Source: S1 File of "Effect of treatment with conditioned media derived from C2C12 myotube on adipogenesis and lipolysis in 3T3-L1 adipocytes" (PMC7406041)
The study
The authors apply electrical pulse stimulation (EPS) to cultured mouse C2C12 muscle cells, collect the conditioned medium, add it to 3T3-L1 adipocytes and measure fat-cell differentiation, lipid breakdown and gene expression.

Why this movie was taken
It documents how the two kinds of C2C12 culture used as medium sources, differentiated myotubes and undifferentiated myoblasts, behave under EPS. Pulses are 35 V, 15–20 mA, at 1 Hz (25 ms pulses at 975 ms intervals). Myotubes were used on day 5 of differentiation. Imaging is phase contrast (Biozero, Keyence) at 20×, with no fluorescent marker; colour tints carry no label information. One field fills the frame. The first and last frames show different fields, so the file seems to be clips shown one after another, probably myotubes first and myoblasts last (inferred from caption order and cell shape; no labels visible in those two frames). Frame interval, playback speed, when pulses start or stop, and scale bar are not given.

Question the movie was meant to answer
What, if anything, do the cells of each culture do during electrical pulse stimulation?

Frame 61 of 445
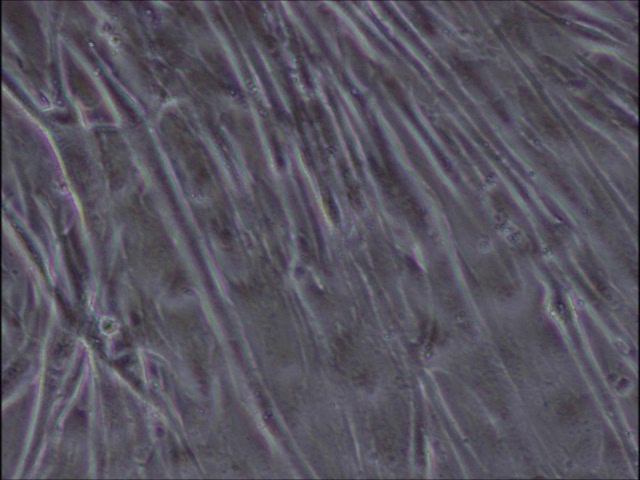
This is the differentiated culture, introduced by a card reading "Myotube+EPS": C2C12 myoblasts have left the cell cycle, aligned and fused end to end and side to side into long myotubes, which are normally multinucleated although nuclei are not clear here. The tubes lie nearly parallel across most of the field, with phase-bright edges where their thick bodies meet thinner surroundings. Several converge on a shared attachment area near a small round cell, which is probably dying or loosely attached. The flat, low-contrast areas between tubes probably hold unfused myoblasts and matrix, which would be stretched passively if a neighbouring tube shortened.

In skeletal muscle generally, a pulse depolarises the membrane, the voltage sensor Cav1.1 opens RyR1, and calcium leaves the sarcoplasmic reticulum. Calcium binds troponin, myosin pulls on actin, and SERCA pumps the calcium back so the fibre relaxes. At 1 Hz, each pulse should leave time for a separate twitch, but only if the tube has built working sarcomeres and calcium release sites. The experiment asks whether these day-5 tubes do so, and whether myoblasts, which lack that machinery, stay still.

At this moment the tubes are extended and attached, with no obvious hypercontracted or detached ones. Striations are not resolved. The card says the tubes are being pulsed, but one frame cannot show whether they are resting or mid-twitch.

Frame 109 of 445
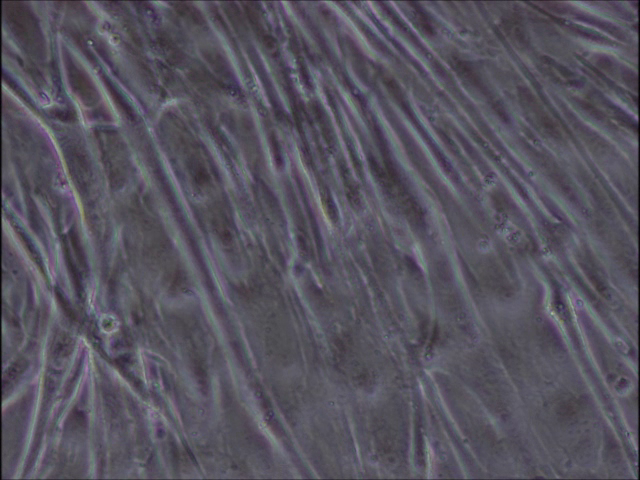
The myotubes are twitching and relaxing. They start this interval already shortened and let go within about a dozen frames. After a rest they contract again from frame 89, peak near 93 and are almost back to rest by 105, so frame 109 catches them relaxed. The curved tube and the tissue above it are drawn toward the converging attachment area, which itself slides along the tubes toward the fan of tubes beyond it. The fan is pulled the opposite way, so the gap between the two closes by 2–3%.

A fast rise, slower release and full return fit calcium-triggered sarcomere shortening followed by calcium re-uptake, rather than migration or sustained contracture. Neighbouring regions move in opposite directions while most far-side tubes hardly move, which rules out dish drift as the cause. The round cell travels about a tenth of its diameter and back, probably carried passively by the tissue beneath it.

Uneven movement would be expected if only some tubes have mature contractile machinery, or if firm attachments make others contract nearly isometrically. No tube detaches or stays shortened, so the adhesions are holding.

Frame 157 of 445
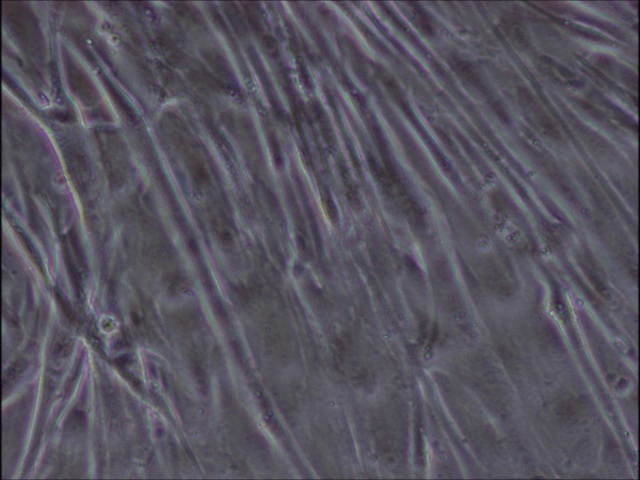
The myotubes twitch twice more, and a steady rhythm is now clear. One contraction begins around frames 117–121 and is over by about 133; the next begins at 149 and is mostly released by 157. With the onset at 89, contractions start about 30 frames apart, which would be close to the 1 Hz pulse rate if the file plays at about 30 frames per second. The playback rate is not given, so this match is likely rather than proven.

The attachment area, round cell, curved tube and tubes in the middle of the field all move in the same captured image, although they pull in different directions. A shared electrical pulse would recruit separate tubes together in this way. In another C2C12 study, unstimulated day-5 cultures showed spontaneous contraction in only a few tubes, while pulsed tubes contracted in step with the stimulus (PMC3534077).

The long tube beside the attachment area hardly moves along its middle, but its lower part is tugged sideways with each twitch. This could be its own contraction or a pull from attached neighbours. Every region returns to rest, so relaxation is complete between beats and nothing suggests contracture.

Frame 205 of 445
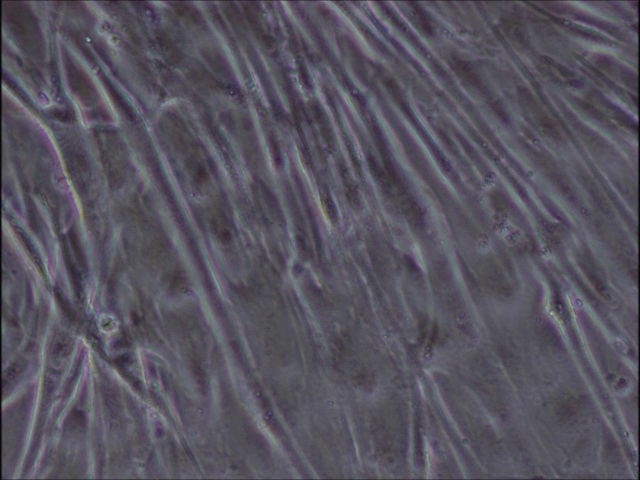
The myotubes complete the relaxation under way at frame 157, rest, and twitch again from about frame 177, peaking near 181 and settling by about 193. The onset again falls close to 30 frames after the previous one. At 205 the most mobile tissue, by the curved tube, is just beginning to shift once more, so this frame catches the tubes at rest or at the very start of the next contraction.

The contraction repeats the earlier ones in place, direction and size: the curved tube and attachment area slide toward the fan of tubes, the round cell rides with them, and most far-side tubes barely move. The same tissue moving by the same amount each time suggests that each pulse recruits the same tubes and that calcium handling resets fully between beats, with no visible fatigue so far. The tubes rest for roughly half of each cycle, which is a train of separate twitches rather than a fused tetanus.

Faint shadows drifting through the flat area do not follow this rhythm and are probably out-of-focus material above the cells. No tube rounds up or retracts, which argues against contracture or visible stimulation damage.

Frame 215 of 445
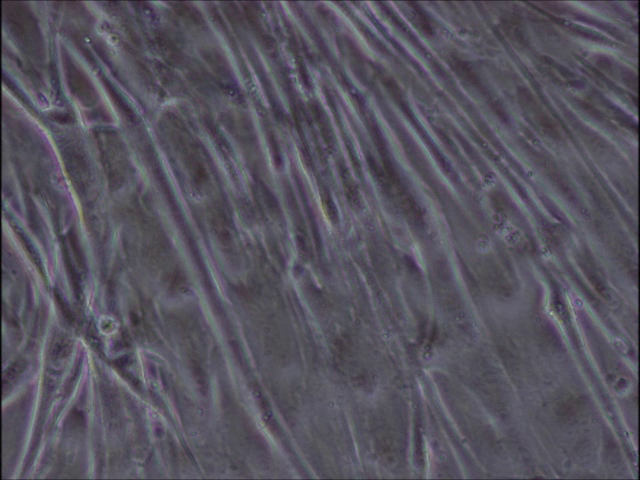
The myotubes contract again: between frames 205 and 209 the curved tube and the tissue joining it are drawn toward the converging attachment area, and that area slides toward the fan of tubes beyond. The shortening is at its greatest at about 209 and has begun to ease by 215. The round cell is carried along by about a tenth of its diameter, the lower part of the long tube is tugged sideways, and most far-side tubes barely move.

The main movement appears within a single newly captured image, while the release is spread over several. Such a quick rise and slower fall suit a calcium pulse that switches on many sarcomeres together, followed by slower calcium re-uptake and detachment of myosin. The contraction arrives on the established spacing of about 30 frames and is as large as the earlier ones, so the tubes are still responding beat by beat. The compliant cell layer beside the curved tube is probably deformed passively by this pull.

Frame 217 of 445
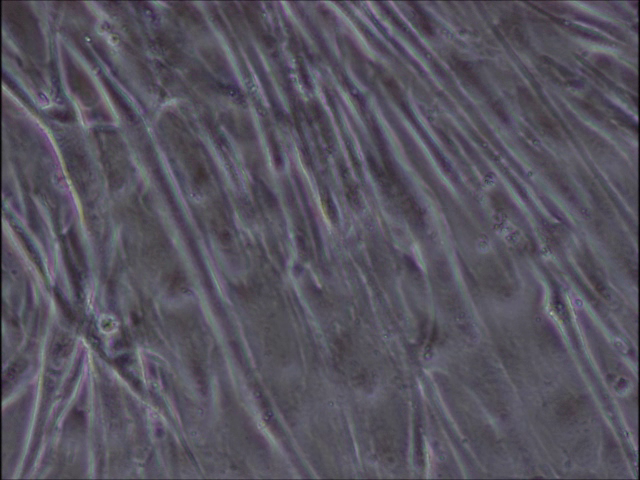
The myotubes are relaxing from the contraction of the previous frames. Between these two closely spaced frames the tissue beside the curved tube recovers about two thirds of its displacement, and the attachment area and round cell slide back toward their resting places together. The tubes in the middle of the field ease at the same moment.

This return is probably calcium being pumped back into the sarcoplasmic reticulum by SERCA, so that myosin lets go and the stretched matrix and neighbouring cells pull the tissue back to length. Calcium itself is not visible here. The anchors hold throughout: each region retraces its path rather than slipping to a new position, as it would if an adhesion had given way.

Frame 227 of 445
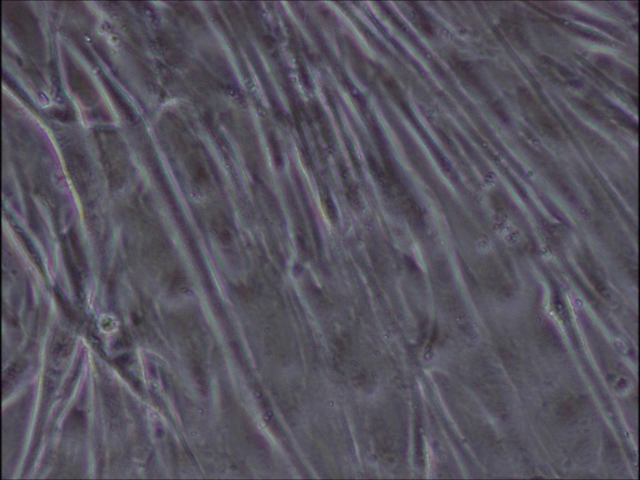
The myotubes finish relaxing and come to rest. The small displacement left at frame 217 fades by 221, and the curved tube, attachment area and round cell then hold the same resting positions they had between earlier twitches. No new contraction begins, as expected so soon after the last: on the spacing of about 30 frames, the next would not be due until shortly after 227.

The tubes and the thin tissue bridge remain straight and taut at rest, so adhesions are probably carrying a steady tension from the cytoskeleton and stretched matrix, on which each twitch is added. Six contractions have now been seen, counting the one already under way at frame 61, and they were of nearly equal size with full relaxation between them. That argues against fatigue, contracture or loss of attachment during this short recording.

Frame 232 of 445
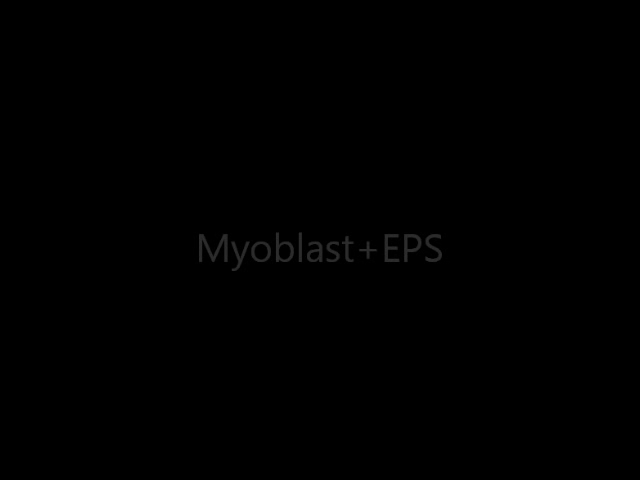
No cells are in view: the myotube field has ended, and a title card reading "Myoblast+EPS" introduces the undifferentiated culture. The disappearance of the tubes is an edit, not detachment or death. The card matches the "Myotube+EPS" card that opened the file, so both cultures are labelled as pulsed and can be compared directly.

The comparison now turns to what differentiation adds. In C2C12 cultures generally, myoblasts are single-nucleated, proliferating cells with non-muscle actomyosin stress fibres but without mature sarcomeres or much Cav1.1-RyR1 coupling. A pulse might still shift their membrane voltage or calcium, but it should not produce a fast twitch; crawling and shape change would be much slower. Rhythmic motion shared by the whole field would instead suggest dish or fluid movement, making this culture a useful control for the rhythmic twitching of the myotubes.

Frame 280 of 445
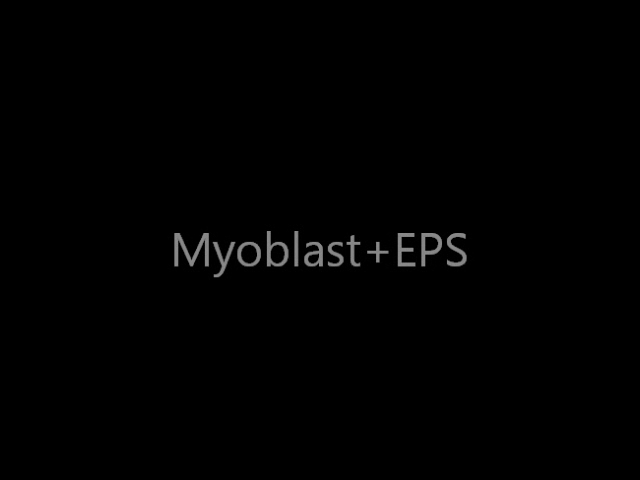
No cells appear during this interval: the "Myoblast+EPS" card stays on throughout and is now fading, so nothing can be learned here about how either culture responds to pulses. The card is an editing break, and its length says nothing about how long the myoblasts had been stimulated before their clip begins.

The prediction for the coming field therefore stands untested. If the myoblasts lack sarcomeres and calcium release coupling, they should hold their shape from pulse to pulse, with only slow crawling or protrusion. Stillness would not show that they ignore the pulses, because changes in membrane voltage, calcium or secretion are invisible in phase contrast. Since the myotubes twitched regularly, a still myoblast field followed for several beat intervals would be good evidence that differentiation supplies the mechanical response.

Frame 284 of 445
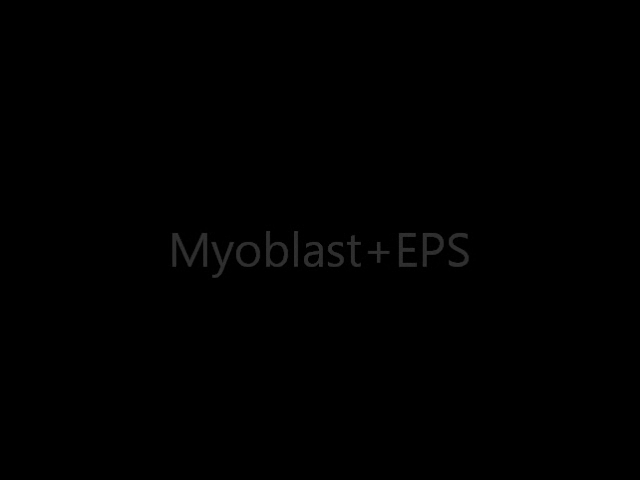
The myoblasts are still out of view: only the fading "Myoblast+EPS" card is on screen, so this interval says nothing about contraction, adhesion or injury in either culture. The fade is an edit and should not be read as a cellular response.

When the cells appear, the first thing to check is whether any have already fused. C2C12 cultures can begin differentiating on their own when they become crowded, so a few elongated, multinucleated cells among the myoblasts could twitch without showing that unfused myoblasts can. The more useful observation will be whether clearly separate cells hold their outlines and attachments over a long enough run of frames to include several pulses, although the unknown frame interval will limit how firmly that can be judged.

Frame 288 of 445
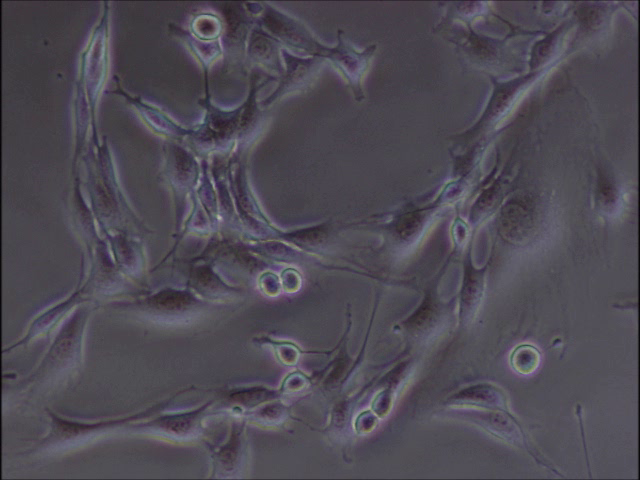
The undifferentiated culture is now in view: mostly separate, spindle-shaped or branched myoblasts, spread with thin processes and touching in loose strands around open, cell-free substrate. Where nuclei can be made out, each cell seems to have one, and no long, parallel tubes like those in the first clip are present, so my concern about spontaneous fusion in a crowded culture looks less likely, although tight clusters hide some cell borders.

Two pairs of rounded, phase-bright cells are probably daughters that have just divided and not yet respread, as expected of myoblasts still cycling in growth conditions. The single round cells could be in mitosis, loosely attached or dying. One very broad, thin cell with a large nucleus shows how far some have flattened, probably on stress fibres and focal adhesions.

One frame cannot show whether any cell moves with a pulse. The outstretched processes and isolated cells will make good markers for that.

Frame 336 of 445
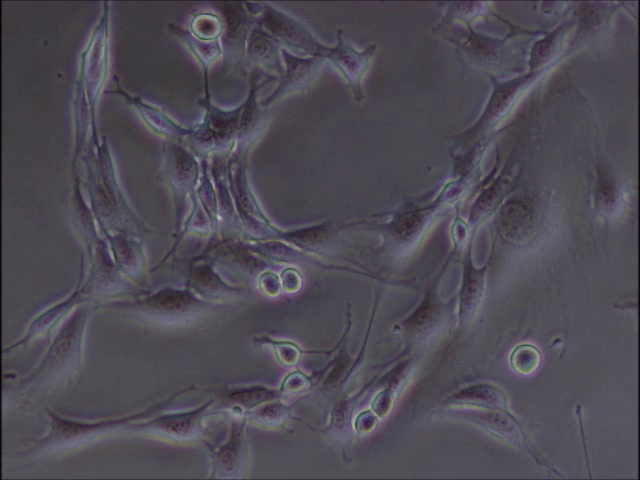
The myoblasts hold their shape and position throughout, with no twitch visible in any cell. The thin outstretched processes stay fixed at both tip and base, the bridging strands neither tighten nor slacken, and the broad flat cell keeps its nucleus and faint margin in place. This fits cells without sarcomeres: even if a pulse shifts their membrane voltage or calcium, non-muscle actomyosin in stress fibres normally changes tension too slowly to produce a twitch.

The paired round cells also have not respread, and no process crawls forward. Both usually take minutes or longer, so the clip probably covers only a short time.

The round, probably loosely held cells stay put too, so the pulses, if running as the card says, do not visibly jostle the dish or medium. In the myotube clip a similar round cell was carried back and forth with every beat, so that movement came from contracting tubes rather than from the pulses shaking the culture. At the myotubes' spacing of about 30 frames, this interval is already long enough to include at least one beat.

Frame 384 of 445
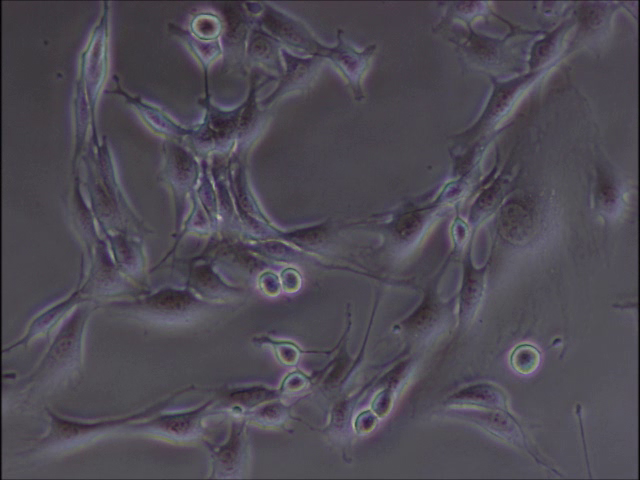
The myoblasts still do not twitch. The bridging strands across the open substrate keep their length and curve, the slender processes stay fixed at tip and base, and the broad flat cell's nucleus holds its place, with nothing beyond flicker. The paired round cells, probably recent daughters, stay closely apposed and have not begun to respread.

Strands that are already taut should pass on even a small pull from one cell to its neighbours, so their steadiness suggests that no cell in them produces a fast pulse of force. This extends the earlier stillness and fits cells held by steady stress-fibre tension, without sarcomeres to turn a calcium rise into rapid shortening. No cell rounds up, blebs or retracts, so there is no visible acute stimulation injury.

If the clip runs near real time, this interval would cover only a pulse or two, and changes in membrane voltage, calcium or secretion would remain invisible.

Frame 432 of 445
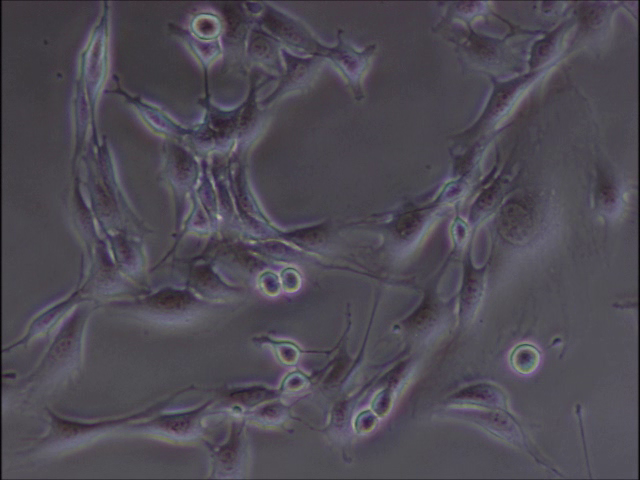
The myoblasts remain mechanically quiet to near the end of their clip. No cell shortens and relaxes, the strands bordering the open substrate keep their curve, and the free-ended process facing that gap neither extends nor retracts. The tiny shifts are a slow drift shared across the field, so they are not contraction.

The clip has now run for nearly five of the myotubes' beat intervals. If both clips play at the same rate and pulses were on, as the card says, twitches like those of the myotubes would have shown repeatedly: the most mobile myotube tissue moved more than ten times the largest beat-like motion found in the myoblasts, which is no more than noise. This strengthens the reading that these cells lack sarcomeres able to turn a pulse into fast shortening, and are held by steady stress-fibre tension. The paired round cells still have not respread, consistent with a short recording.

The contrast with the rhythmically twitching myotubes is therefore clear. Stillness leaves open calcium or secretory responses that could alter the conditioned medium.

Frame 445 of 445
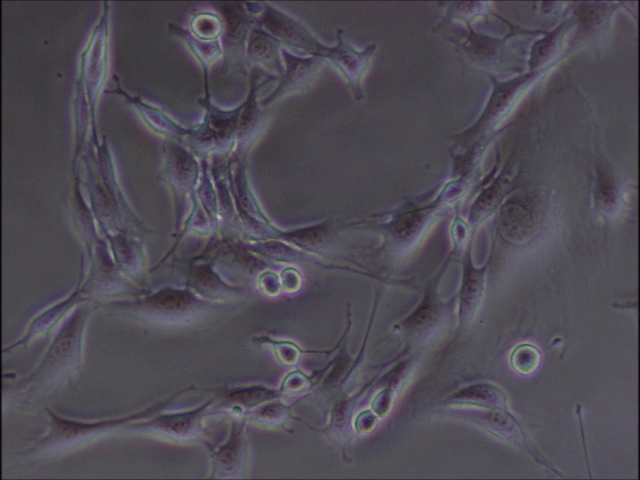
The myoblasts end their clip as they began it, with no twitch, retraction or rounding. Where several cells meet beside the broad flat cell, the small oval gaps between them keep their outline. A pull from any bordering cell should distort these gaps, so their constancy points to a steady balance between stress-fibre tension, cell-cell contacts and substrate adhesion. The flat cell's nucleus also stays in place, and the paired round cells have not respread.

This is what would be expected of cells without sarcomeres: any pulse-driven change in voltage or calcium has no fast contractile machinery to act on. If the pulses were on, as the card says, they caused no visible acute damage either.

For the movie's question, myoblasts show no visible mechanical response, while myotubes under the same labelled stimulation twitch together at a regular rhythm and relax fully between beats. The clips support the idea that differentiation adds contractility. They do not show the myotubes with pulses off, so pulse control is inferred from the rhythm and synchrony, and neither clip shows what the cells secrete into the medium.

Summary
In skeletal muscle generally, a pulse depolarises the membrane, Cav1.1 opens RyR1, calcium lets myosin pull on actin, and SERCA pumping allows relaxation. Differentiation builds this machinery.

After a "Myotube+EPS" card, the first culture shows long, nearly parallel myotubes, several converging on a shared attachment area. They twitch rhythmically: one contraction is under way at frame 61, and others begin near 89, 118, 149, 177 and 207, about 30 frames apart. Each rises quickly, releases more slowly and returns to rest. The curved tube and attachment area slide toward a fan of tubes, closing the gap to it by 2–3%, and a round cell is carried by a tenth of its diameter. The tubes that move do so together, most strongly around the convergence; most far-side tubes barely move. Size stays steady, with no fatigue or contracture.

A "Myoblast+EPS" card (about 228–286) separates the clips. From frame 288 to 445, mostly separate myoblasts keep their outlines, processes and contacts, apart from a tiny drift of the whole field. They are probably held by steady stress-fibre tension, without sarcomeres to shorten quickly. Neither culture shows detachment or obvious acute injury.

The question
The movie answers it well for movement. Under the same labelled stimulation, myotubes twitch repeatedly and in step, whereas no myoblast twitches, retracts or rounds up over about five such beat intervals. The rhythm would match the 1 Hz pulses if the file plays near 30 frames per second, but the playback rate is not given. Pacing by the pulses is therefore inferred, chiefly from regularity and synchrony. In another study, unstimulated day-5 C2C12 cultures showed spontaneous contraction in only a few tubes, while pulsed tubes contracted in step with the stimulus (PMC3534077). There is no pulse-off clip, and phase contrast cannot show calcium or secretory responses, so still myoblasts may yet respond chemically.

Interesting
First, the twitches are in step but uneven: large where tubes converge and almost absent on the far side. The quiet tubes may be immature, or may contract isometrically against firm anchors. I am confident of the pattern, not of its cause; calcium and traction-force imaging with pulse-locked frames would separate the two.

Second, the myoblast field is sparse and contains paired round cells, probably recent daughters, while the myotube field is nearly covered. I am confident of the density difference in these fields, less so of division. If typical, cell mass and cycling could alter conditioned medium independently of contraction. DNA and protein normalisation, EdU labelling and density-matched, cell-cycle-arrested myoblasts would test this.

Third, one myoblast-culture cell is exceptionally broad and thin, with a large nucleus. It could be polyploid, senescent or simply well spread; confidence in any one explanation is low. DNA content, senescence-associated β-galactosidase and p21 staining would distinguish them, and could reveal a subpopulation with different secretion.

